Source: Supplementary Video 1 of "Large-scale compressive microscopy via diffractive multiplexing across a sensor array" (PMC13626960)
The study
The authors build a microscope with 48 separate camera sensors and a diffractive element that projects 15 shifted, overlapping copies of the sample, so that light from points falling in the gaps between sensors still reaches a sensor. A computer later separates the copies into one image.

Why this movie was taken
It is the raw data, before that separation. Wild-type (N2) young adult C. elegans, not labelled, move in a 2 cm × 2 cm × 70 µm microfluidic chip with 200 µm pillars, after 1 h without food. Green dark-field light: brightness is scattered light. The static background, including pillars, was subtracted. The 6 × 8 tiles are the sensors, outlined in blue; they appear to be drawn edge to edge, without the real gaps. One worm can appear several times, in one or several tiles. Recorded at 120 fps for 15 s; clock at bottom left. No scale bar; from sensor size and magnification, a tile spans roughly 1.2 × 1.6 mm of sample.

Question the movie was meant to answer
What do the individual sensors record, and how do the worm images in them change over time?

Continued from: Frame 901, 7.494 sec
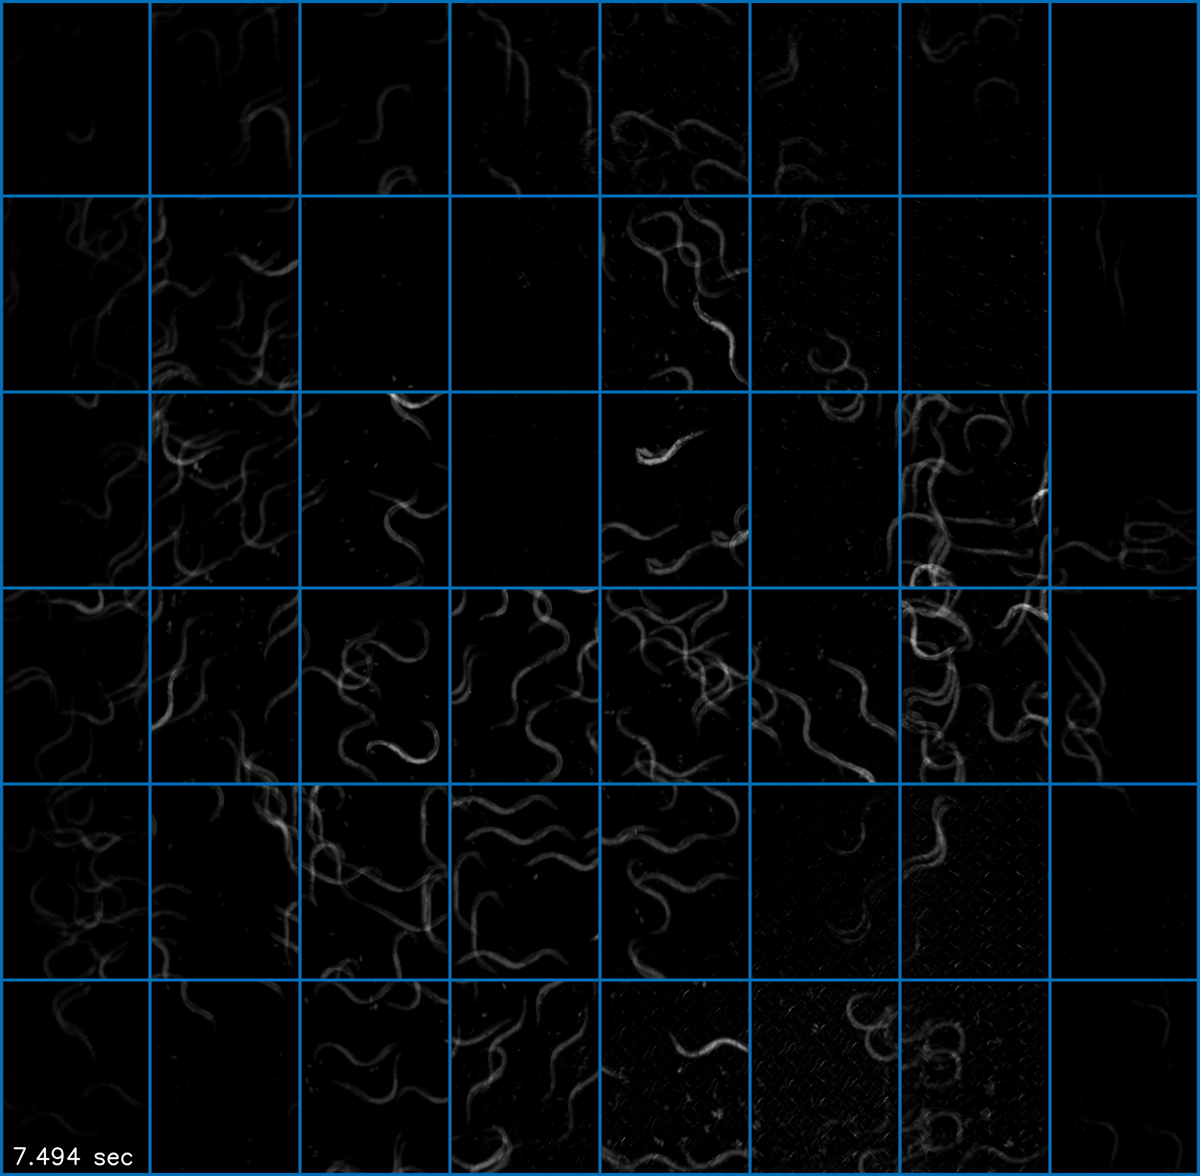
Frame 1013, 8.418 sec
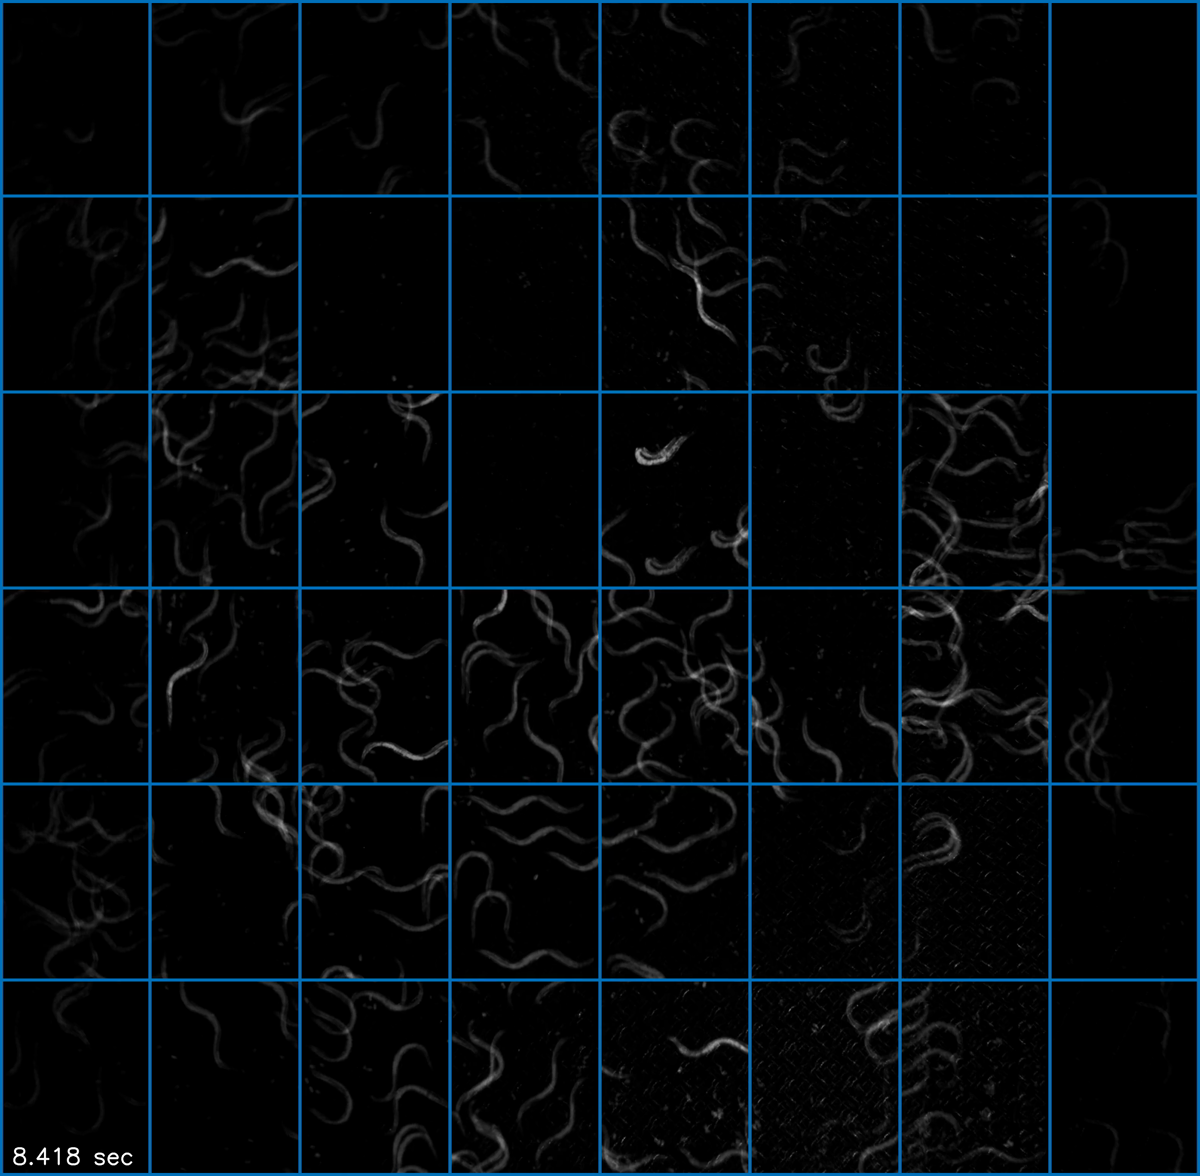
Turns and runs now alternate quickly, with one worm bending deeply again. In the fifth row, seventh tile, the worm that coiled earlier swings its upper end over into a hook. Strong one-sided contraction has probably returned, though whether this is another turn is undecided. In the first row, fifth tile, paired arches close into near-rings together, as copies of one turning animal should.

In the fourth row, eighth tile, outlines wind into loops by about 7.8 s, then stretch out by 8.3 s. The uppermost trailing end moves down by roughly 0.35 mm in 0.9 s, so these large alternating bends do carry that worm along.

Runs continue: in the fourth row, sixth tile, two trailing ends advance in step at roughly 0.4 mm/s.

The bright worm in the third row, fifth tile, draws its straight end in by another 0.15 mm against a fixed curl, and a fainter outline below shortens similarly. This supports folding.

The long-still first-row, sixth-tile arcs now extend into shallow waves, so that pause has probably ended.

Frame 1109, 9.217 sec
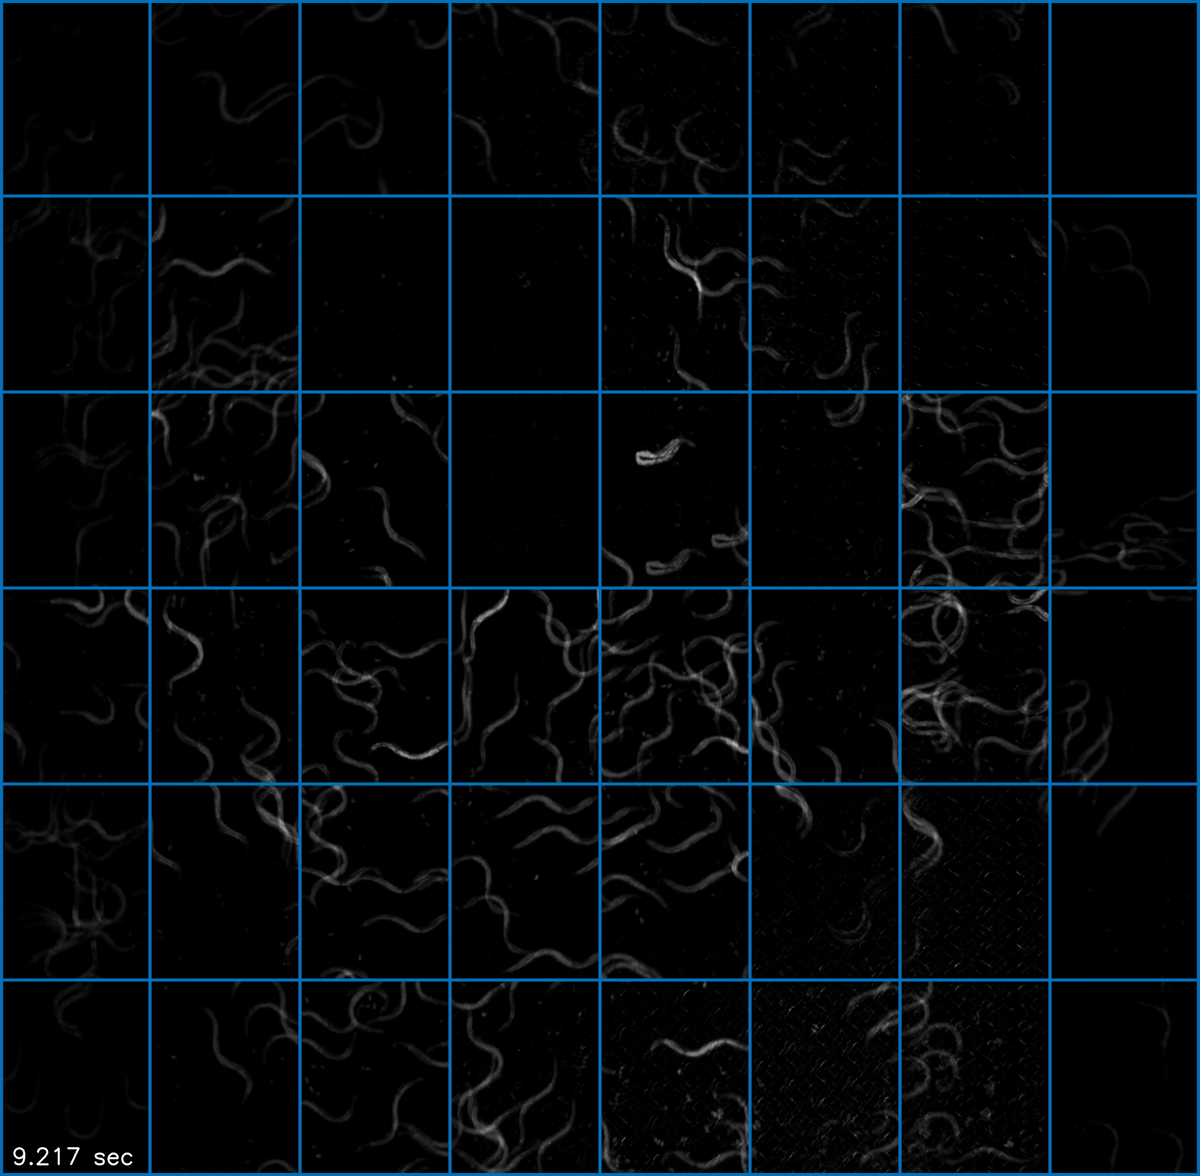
Several worms are leaving tight bends, while the bright folded worm closes further. In the fifth row, seventh tile, the hook's upper arm swings up as its lower arm shortens, leaving a shallow curve within 0.8 s. It never coiled, so an ordinary deep bend now fits better than a second omega-like turn. In the second row, sixth tile, the C and near-ring open and extend one end by about 0.25 mm, so one-sided contraction has probably eased.

In the fourth row, fourth tile, paired arches draw their arms over the crest and down the other side within roughly 0.5 s, as a body threading its own bend would.

The bright worm in the third row, fifth tile, and its two fainter neighbours close into matching hairpins around a fixed apex. This confirms folding and strengthens the copy reading. New rings tighten in the fourth row, seventh tile, though overlap hides individual paths.

Runs continue at roughly 0.3–0.4 mm/s in the fourth row, sixth tile.

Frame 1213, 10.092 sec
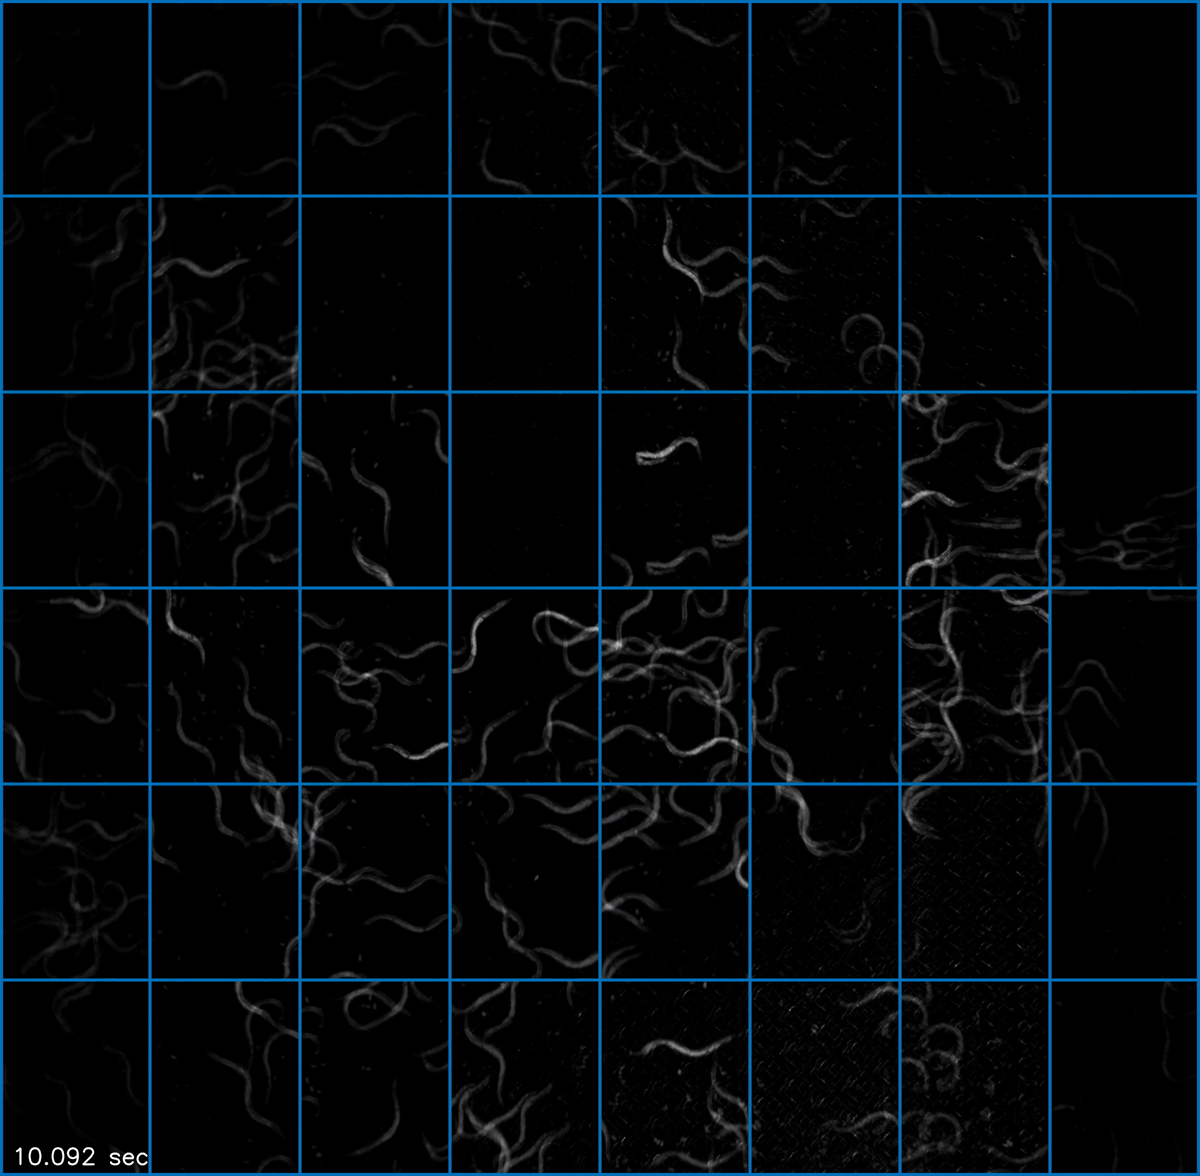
Several turns now give way to travel as bodies thread out of their bends. In the third row, fifth tile, the folded worm keeps its apex fixed while the short arm draws in and the other extends by roughly 0.1–0.15 mm into a new arch. Both fainter copies match. The strong contraction probably stays at one place while successive body segments pass through it, the route out of the hairpin seen earlier.

The rings in the fourth row, seventh tile, narrow and then lengthen into a shallow wave, and the near-rings in the first row, fifth tile, also flatten, so alternating muscle activity has probably resumed.

In the second row, sixth tile, the worm instead drives its free end up into an S by about 9.4 s and over into an arch that nearly closes by 9.9 s. This bend is opposite in sign to the earlier C, so the other muscle band has probably taken over in one very large undulation.

Runs continue: in the fifth row, fourth tile, one body pulls its trailing end over the crest, and paired outlines advance at roughly 0.3–0.4 mm/s. The first-row, sixth-tile outlines barely change.

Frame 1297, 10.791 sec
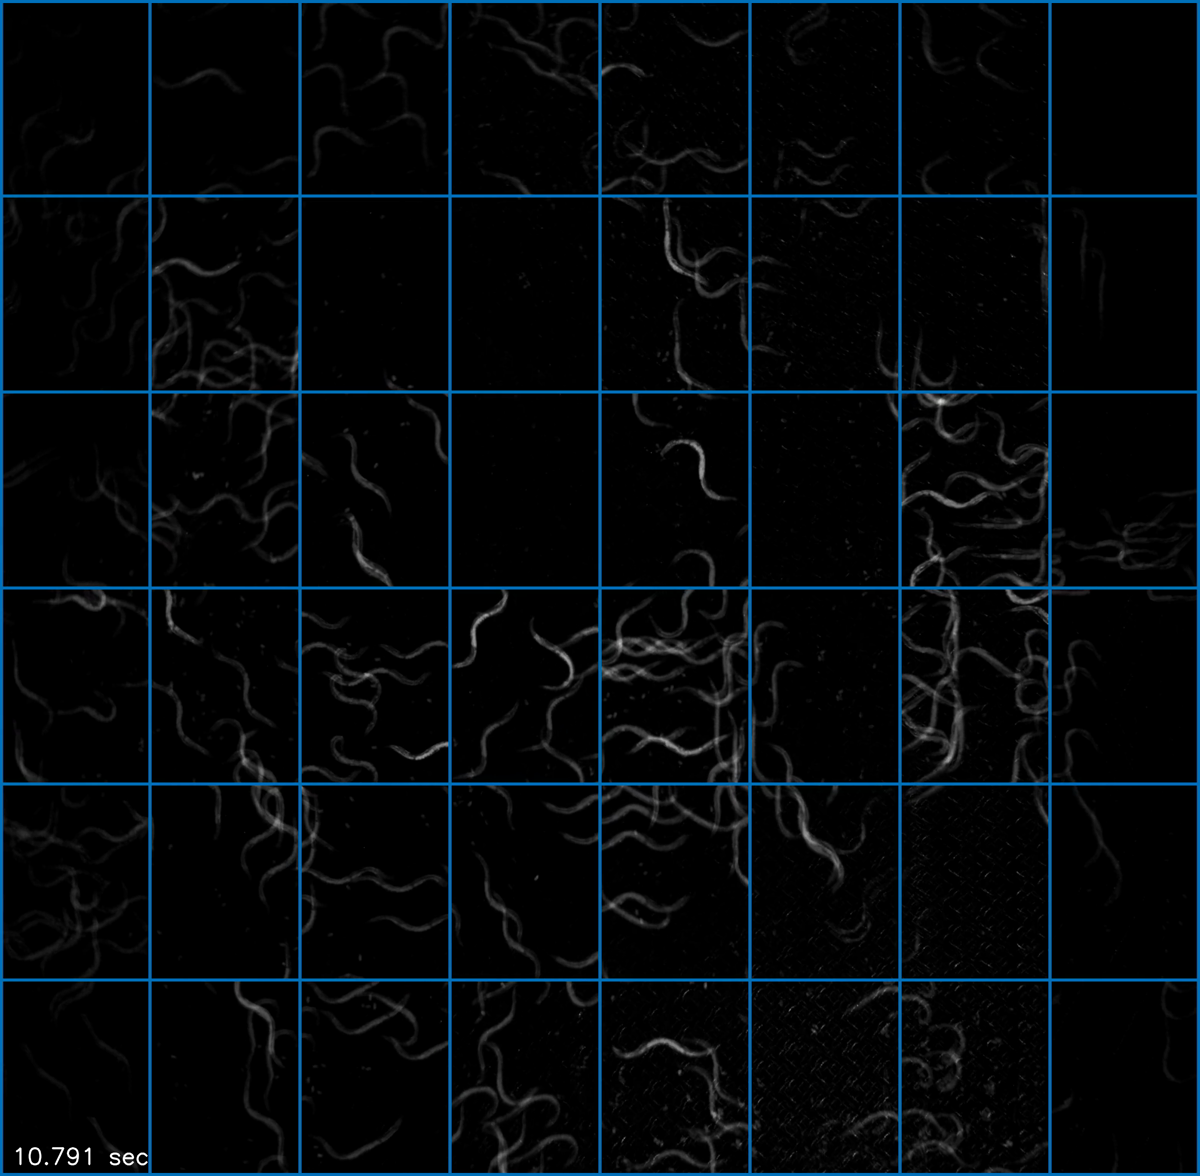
A folded worm completes its turn and starts a new undulation. In the third row, fifth tile, the short arm slips out of the hairpin within about 0.15 s, and the arched end then travels down the far side of its crest, forming a counterbend and leaving an S. The lead end covers roughly 0.5 mm in 0.7 s, faster than earlier runs, while the crest shifts little. The one-sided contraction has probably ended in the last segments, and alternating muscle activity now drives travel with good purchase. The fainter copy below follows.

In the fourth row, fourth tile, the bright loop narrows until about 10.3 s, then opens as its upper arm is drawn around the bend. The near-rings in the second row, sixth tile, also unwind, so that deep bend was short-lived.

The hooked end in the fifth row, sixth tile, extends, straightening that worm. Shallow waves in the first row, third tile, deepen into arches together. The bright body in the second row, second tile, creeps through its bends by only about 0.1 mm, so slow travel goes on beside the fast run.

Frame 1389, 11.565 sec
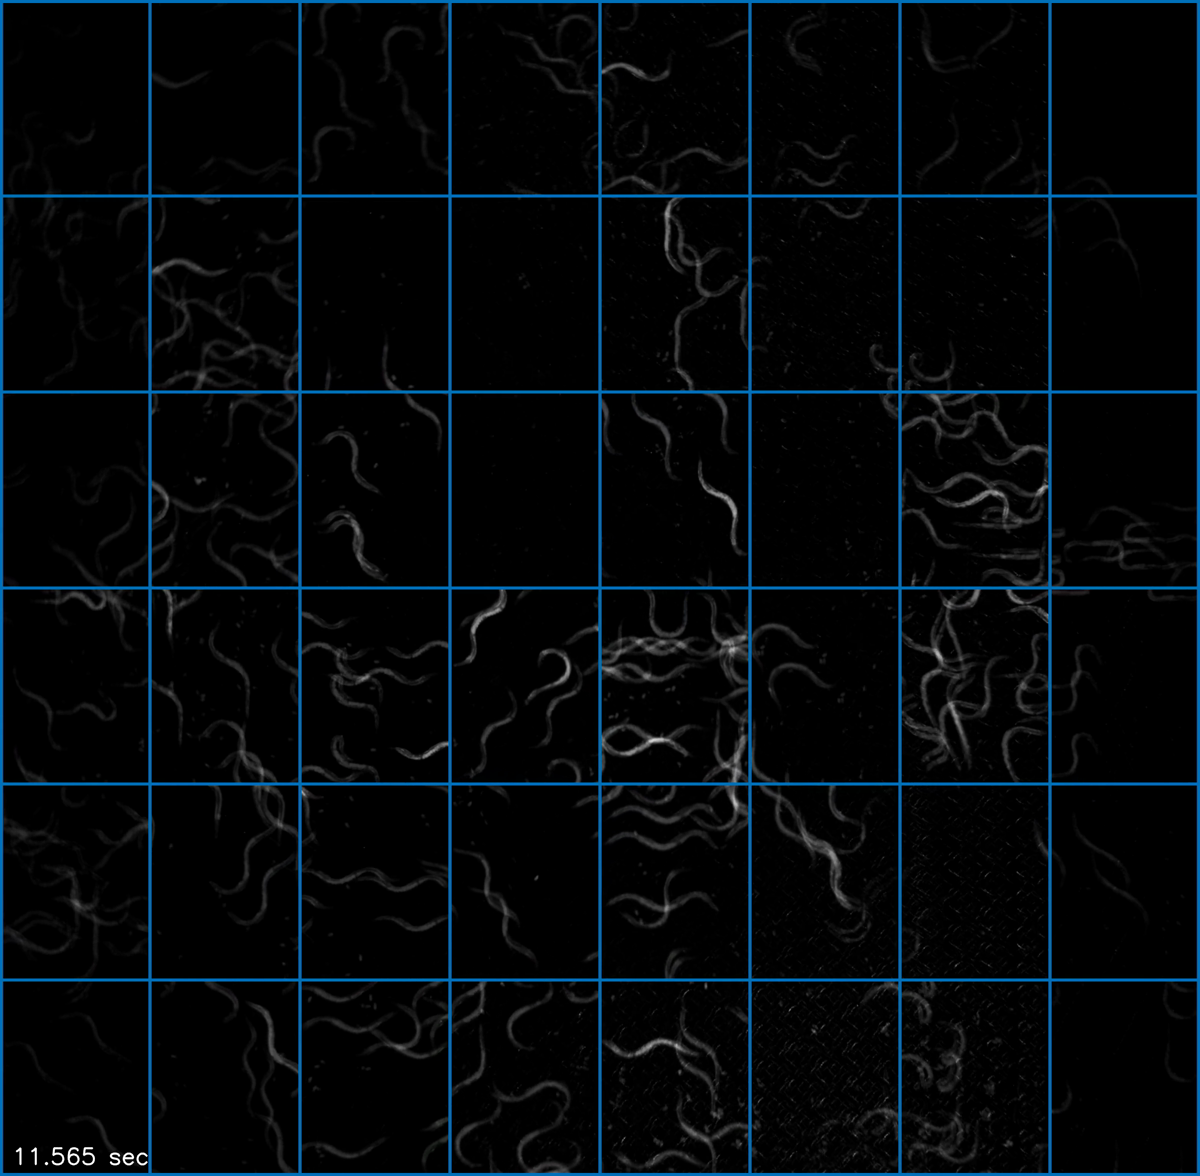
The worm that escaped its fold is now in a sustained run. In the third row, fifth tile, its trailing end is drawn over the old crest while the leading end swings down into the next bend, each covering roughly 0.4–0.5 mm in 0.8 s. Alternating contraction of the two muscle bands probably renews the front bend while the body follows almost the same track. The fainter outline above advances with it.

The outlines in the fourth row, sixth tile, send their upper ends over and down a crest while their lower arms shorten, another body threading its own bend. In the third row, third tile, the upper ends lengthen and curl into hooks together, so that worm is starting a new deep bend. In the second row, around the sixth and seventh tiles, long arms shorten into tight hooks in step. Whether either becomes a turn is undecided.

The bright body in the second row, second tile, stops briefly until about 11.1 s and then creeps on by about 0.1 mm, while the lower waves in the first row, sixth tile, barely change. Slow travel and pauses therefore persist beside fast travel.

